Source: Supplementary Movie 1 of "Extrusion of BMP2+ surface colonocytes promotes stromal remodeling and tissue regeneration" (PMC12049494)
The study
The authors use DSS colitis in mice, mouse colon organoids and organoid-stroma co-cultures (assembloids) to ask what the inflammatory cytokine interferon gamma (IFN-γ) does to the colon epithelium during injury and repair.

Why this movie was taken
Organoids contain epithelium only, so they show direct epithelial responses to IFN-γ. They were derived from the colon of untreated wild-type mice. Four panels, left to right: progenitor organoids (full medium, enriched in stem and progenitor cells) untreated, then with IFN-γ; differentiated organoids (growth factor-reduced medium, enriched in colonocytes) untreated, then with IFN-γ. The images are greyscale transmitted light with no fluorescent marker visible. The supplement gives 23 h with or without IFN-γ; the methods give one z-stack every 20 min for live imaging in general, but no clock is printed, so the exact time per movie frame is not certain. The methods list 50 ng/ml mouse IFN-γ. Scale bar 100 µm.

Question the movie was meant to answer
How do size, shape and appearance of progenitor and differentiated organoids change over time with and without IFN-γ, and do the two types differ in their response?

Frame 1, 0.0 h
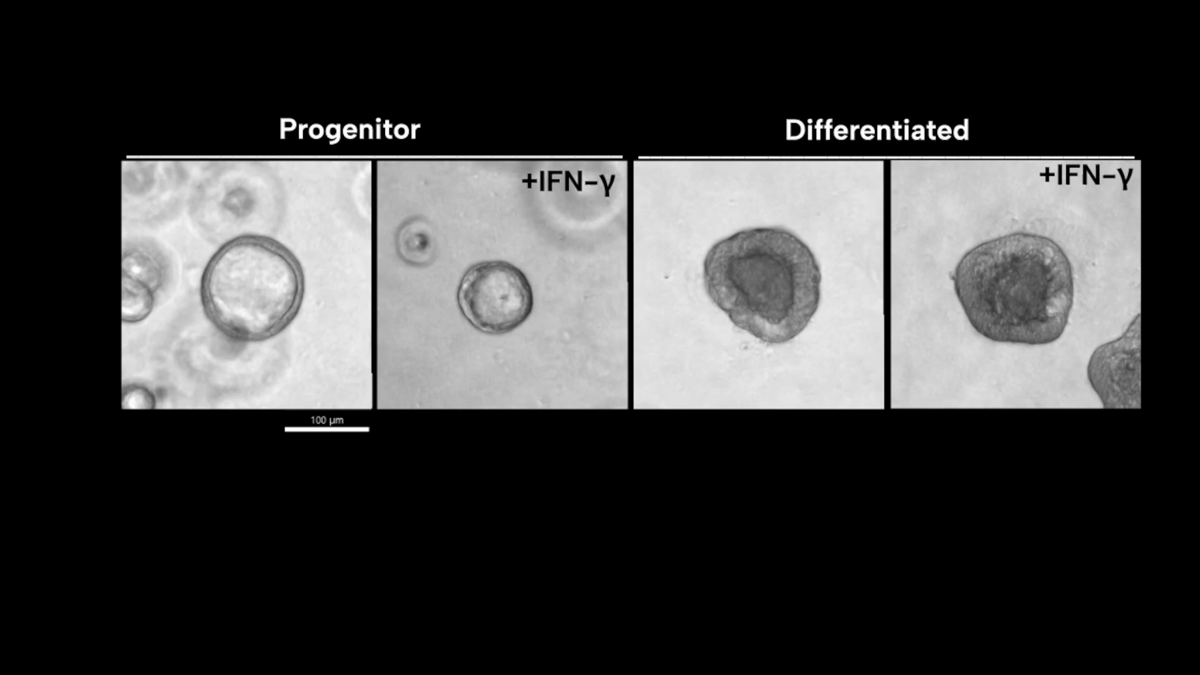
Each organoid is a closed shell of mouse colon epithelium, normally with its apical side facing the lumen and its basal side facing the matrix and medium. With no immune or stromal cells present, any response to added IFN-γ must come from the epithelium itself. In other work, IFN-γ binds its receptor on epithelial cells and signals through JAK1/2 to STAT1, switching on genes for antigen presentation, antimicrobial defence and, in some settings, cell death. The experiment asks whether stem/progenitor cells and colonocytes respond alike.

At the start all four organoids are intact. The progenitor organoids are round cysts: their smooth epithelium, roughly 10 µm thick in the untreated one, encloses a clear lumen, probably kept inflated by ion and water transport into it. The differentiated organoids have a much thicker wall, consistent with taller, columnar colonocytes, around a dark, compact lumen that probably holds shed cells and secreted material; transmitted light cannot identify the contents.

Neither treated organoid shows obvious damage yet, but both already differ from their controls. The treated progenitor cyst starts smaller, about 89 versus 125 µm across, and the treated colonocyte organoid has a larger, less sharply bounded core with a pale gap on one side. Those differences cannot be credited to IFN-γ, so each organoid must be compared with its own starting state.

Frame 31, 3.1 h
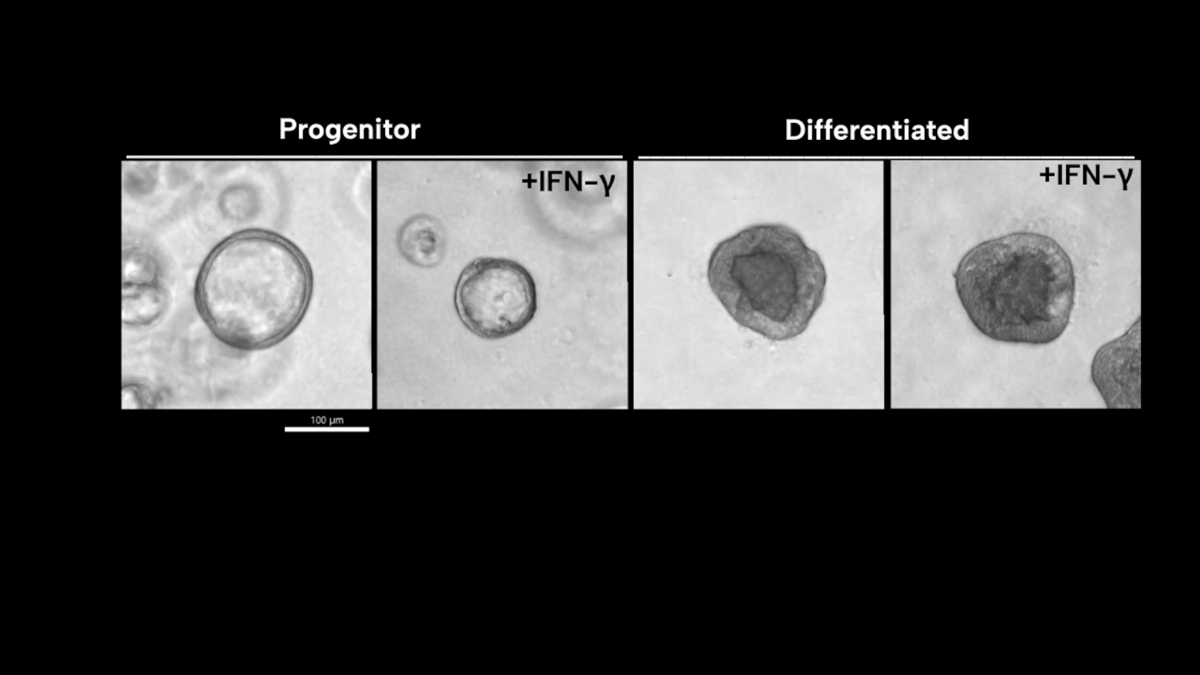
Both progenitor cysts are still inflating, so three hours of IFN-γ has not stopped the epithelium from sealing its lumen and moving fluid into it. The untreated cyst widens steadily from about 125 to 142 µm and the treated one from about 89 to 98 µm, roughly 13% versus 10%. The clear lumen accounts for most of the gain, which fits ion-driven water entry stretching the wall, probably with some cell division. The slightly slower treated growth is too small a difference, in one organoid each, to credit to IFN-γ.

From about 1 h a small body sits in the treated lumen against the wall and stays there. It is probably a cell extruded apically while its neighbours keep the sheet closed; a single event could be ordinary turnover. The smaller treated neighbour turns granular inside at the end, which could be early damage or a focus change.

One untreated progenitor cyst does fail: a small one at the panel corner loses its round outline at 2.8–3.1 h and granular material lies outside it, probably a burst. Rupture therefore happens without IFN-γ.

The differentiated organoids barely change in size, with or without IFN-γ, so the colonocytes show no visible response yet.

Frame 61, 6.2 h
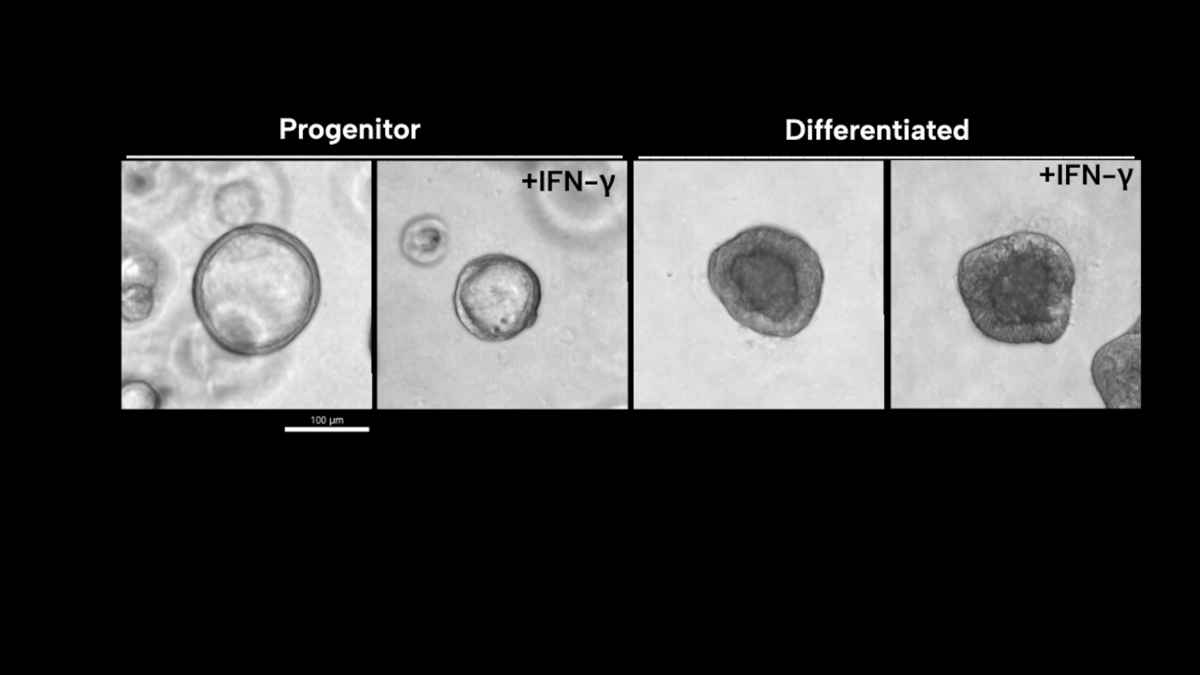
The progenitor epithelium keeps filling its lumen in both conditions, and six hours of IFN-γ has not broken the seal. The untreated cyst widens steadily from about 142 to 155 µm and the treated one from about 98 to 105 µm, so their proportional growth remains similar at 9% and 7%. The treated wall becomes slightly less even, with a small outward bulge and dark bodies still against its luminal side, probably extruded cells. Its smaller neighbour stays round around a compact dark body, so the earlier granularity probably reflects luminal contents rather than wall breakdown.

Untreated progenitor epithelium can lose its seal and regain it. The burst corner cyst is round and closed again by 4.7 h, and the lower of two touching cysts at the panel edge abruptly shrinks and darkens by about 4.4 h, probably releasing its luminal fluid. Deflation alone is therefore no proof of IFN-γ damage.

The untreated colonocyte organoid rounds slightly. The treated one develops a more notched outline and a darker, striated wall from about 5 h, and its dark core widens from about a quarter to over a third of its area. Contraction or rearrangement of its columnar cells could do this, without clear loss of tissue; rotation or focus could contribute.

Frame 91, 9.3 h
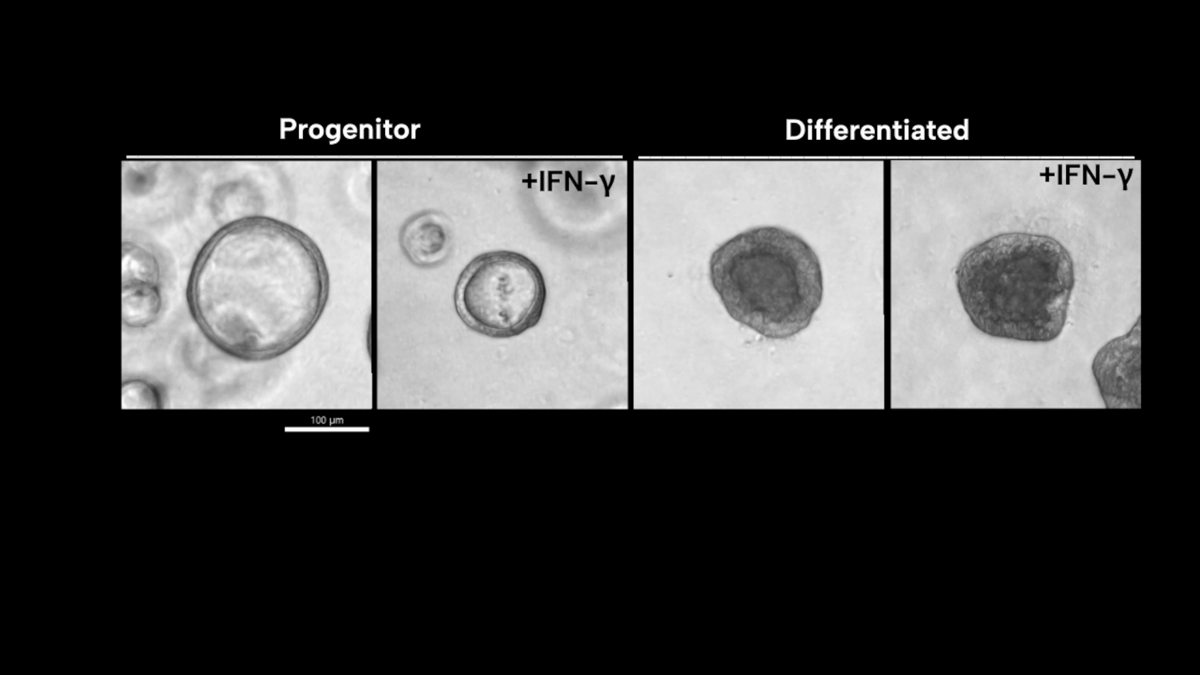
The treated progenitor cyst now falls behind its control. The untreated epithelium keeps filling its lumen at a steady pace and widens from about 155 to 169 µm, roughly 9%. The treated cyst gains only about 2%, from 105 to 107 µm, and its wall looks thicker on one side. Slower fluid entry, leakage or less division could each explain this, but its smaller treated neighbour enlarges by about 10%, so the slowing is not shared and is only a first hint of an IFN-γ effect.

Dark bodies gather in the middle of the treated lumen from about 7.8 h and form a cluster by 9.3 h, probably extruded cells or their fragments, while the wall stays closed. The control also gains a small luminal body at 7.8 h, so some shedding is normal. Its wall briefly bulges inward around 8.8 h, perhaps a cell rounding up to divide. The untreated edge cyst that had deflated swells and clears again by 9.3 h, as if its epithelium has resealed.

Neither differentiated organoid narrows by more than about 1%, but the treated one is changing inside: its dark core spreads from over a third to about half of its area and blurs into the wall. The untreated core widens less and stays paler. Cells shed into the lumen or local disorganisation of the colonocytes could explain this, though rotation or focus could contribute.

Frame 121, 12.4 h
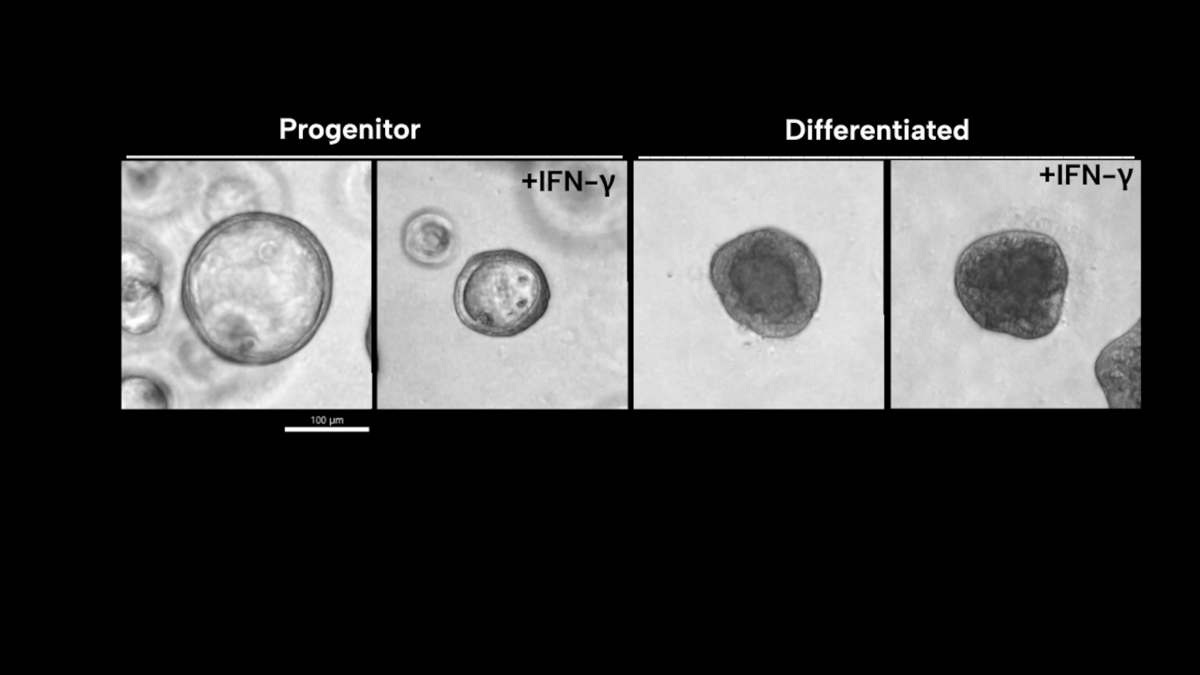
Twelve hours of IFN-γ has still not broken the progenitor epithelium: both cysts keep a closed wall and go on filling. The untreated cyst widens from about 169 to 182 µm (8%) and the treated one from about 107 to 110 µm (3%), a second interval of slow growth. Its smaller treated neighbour has meanwhile gone from about 64 to 74 µm since 6.2 h, so the two treated cysts do not agree and the slowing cannot be credited to IFN-γ.

The treated lumen's central cluster separates into several compact, rounded bodies by about 10.9 h. They lie toward one side, and a rounded body sits against the opposite wall at the end. They are probably shed cells or fragments retained in the sealed lumen. A single ring-like body appears in the control at 12.4 h, possibly a rounded cell, though focus could have revealed it.

The untreated colonocytes change little. The treated differentiated organoid narrows by only about 2%, but its dark core deepens and spreads to over 60% of its area, from about half, and the pale gap becomes less distinct. The control's core gains only a few percent. The treated wall is losing its distinction from the core before the organoid shrinks much, as if cells or debris pack inward; death of those cells is not visible as such.

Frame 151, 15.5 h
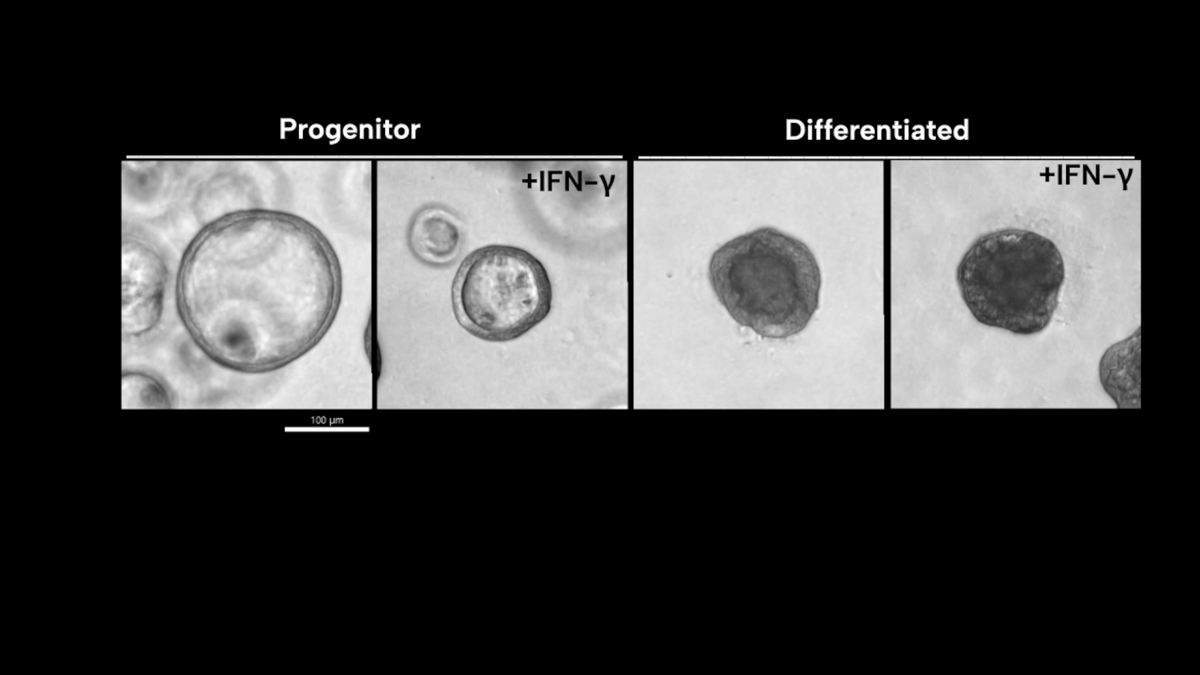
The treated colonocyte organoid is now compacting progressively, the clearest difference between the two differentiated organoids so far. It narrows by about 6% in three hours, while its untreated counterpart narrows by about 1% and keeps its layered wall and core. The treated wall darkens until it is hard to tell from the core, and the pale gap disappears. Contraction, packing of dying cells into the lumen or loss of fluid could each explain this. The steady narrowing and darkening make rotation alone unlikely, though no cell death is directly visible.

Progenitor epithelium keeps inflating under IFN-γ, again at nearly the control's pace: the untreated cyst widens from about 182 to 197 µm (8%) and the treated one from about 110 to 118 µm (7%), with a closed wall. The treated wall is probably extruding cells. A rounded body on its luminal face breaks into granules by 14.4 h, and at 13.7–14.4 h a pale body pushes into the lumen from another stretch.

The untreated lumen collects material too. Its ring-like body fades by 14.0 h, probably leaving focus, and a dark mass appears low against the wall from about 14 h and darkens by 15.5 h. It may be pooled shed cells, or another structure seen through the cyst.

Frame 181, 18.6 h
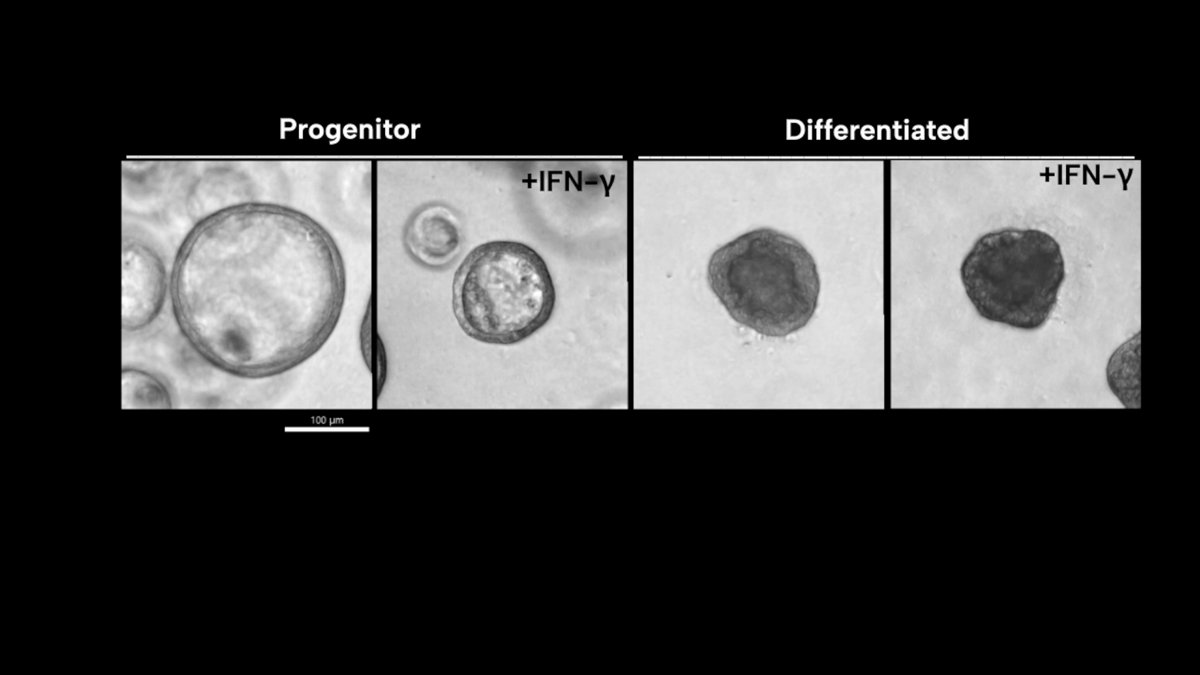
The progenitor epithelium's response to IFN-γ now shows mainly on the luminal side, while its seal holds. The treated cyst keeps filling, from about 118 to 124 µm (5%), but from about 17.1 h dark granular material builds up along one side of its lumen and blurs the inner border of the wall there. This is probably shed cells and fragments settling on the epithelium, or cells in that stretch rounding up to leave it; focus could add to the blur. The untreated cyst widens from about 197 to 209 µm (6%) with a smooth wall. Its lumen keeps the dark mass and gains a small bright body at 16.6 h, so shedding is not unique to IFN-γ, only more widespread with it.

Two touching untreated cysts at the panel edge appear to fuse. The seam between them opens from about 17.1 h and is gone by 18.6 h, leaving one smooth outline. In other epithelial cysts, luminal pressure drives such fusion (PMC12238380).

The treated colonocytes go on compacting, but slowly: their organoid loses another 3–4% in mean diameter, and its outline becomes more angular. Uneven contraction or local cell loss could do this. A treated neighbour's edge has also drawn back since about 12 h, which may be compaction or drift. The untreated colonocytes narrow by only 1% and keep their layering.

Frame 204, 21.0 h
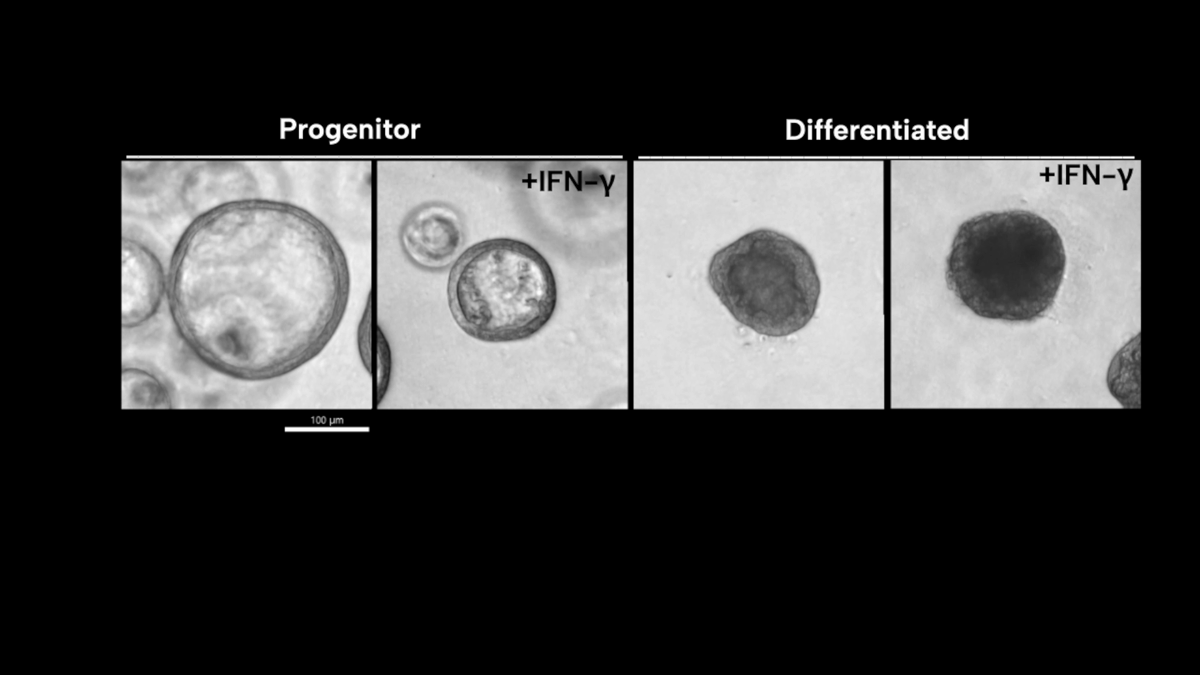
The treated colonocytes probably lose epithelial integrity here, turning slow compaction into abrupt failure. Their outline becomes more scalloped until 19.9 h; the organoid widens by about 6% by 20.2 h, then rounds up by 20.6 h to roughly 13% above its 18.6 h size, close to its starting width. Pale granular material appears outside one side at the same time, while the core becomes much darker. Dying cells swelling and blebbing, or a wall break releasing luminal contents, could explain this. By 21.0 h only a thin fringe remains and the organoid has shifted toward that side, so the material, seen at a single time point, has probably dispersed or been partly covered. Refocusing alone would not explain the sudden material, but death pathway and rupture site cannot be read without a marker. In human small-bowel organoids, IFN-γ alone killed enterocytes in particular (PMC11994596).

The untreated colonocytes stay unchanged. Both progenitor cysts widen another 3–4% with closed walls, the treated one still carrying widespread luminal debris and the untreated one its single dark mass. Colonocytes therefore look more vulnerable to IFN-γ, though this is one organoid per condition.

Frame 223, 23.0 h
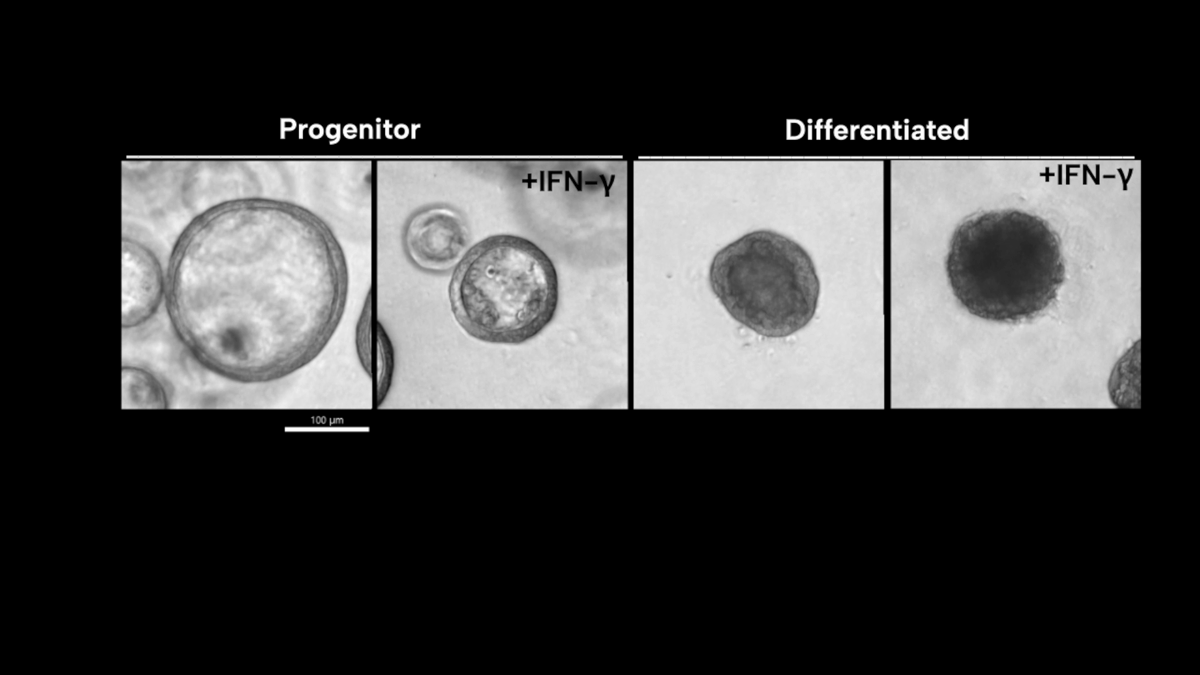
The treated colonocytes go on losing their orderly surface after the abrupt change at about 20 h. Their organoid keeps its enlarged width and stays opaque, but from about 22.0 h its outline breaks into small rounded bumps and loose fringes. By 23.0 h it is most ragged on the side opposite the one where material appeared earlier, so damage is not confined to one breach. This is probably blebbing or dying cells detaching from the sheet. The organoid neither re-forms a smooth wall nor shrinks back, which favours lasting damage over brief swelling, although the death pathway remains unknown. The part of a treated neighbour in view keeps a defined edge, so timing may vary between organoids.

The untreated colonocytes remain intact. Both progenitor cysts are slowing, each widening only about 1.5%, to about 220 µm untreated and 130 µm treated, with closed walls; the treated one carries granular debris along its luminal side. Over 23 h, IFN-γ is therefore associated with widespread luminal shedding but continued inflation in progenitors, and with compaction then disintegration in colonocytes, consistent with greater colonocyte sensitivity but shown in single organoids.

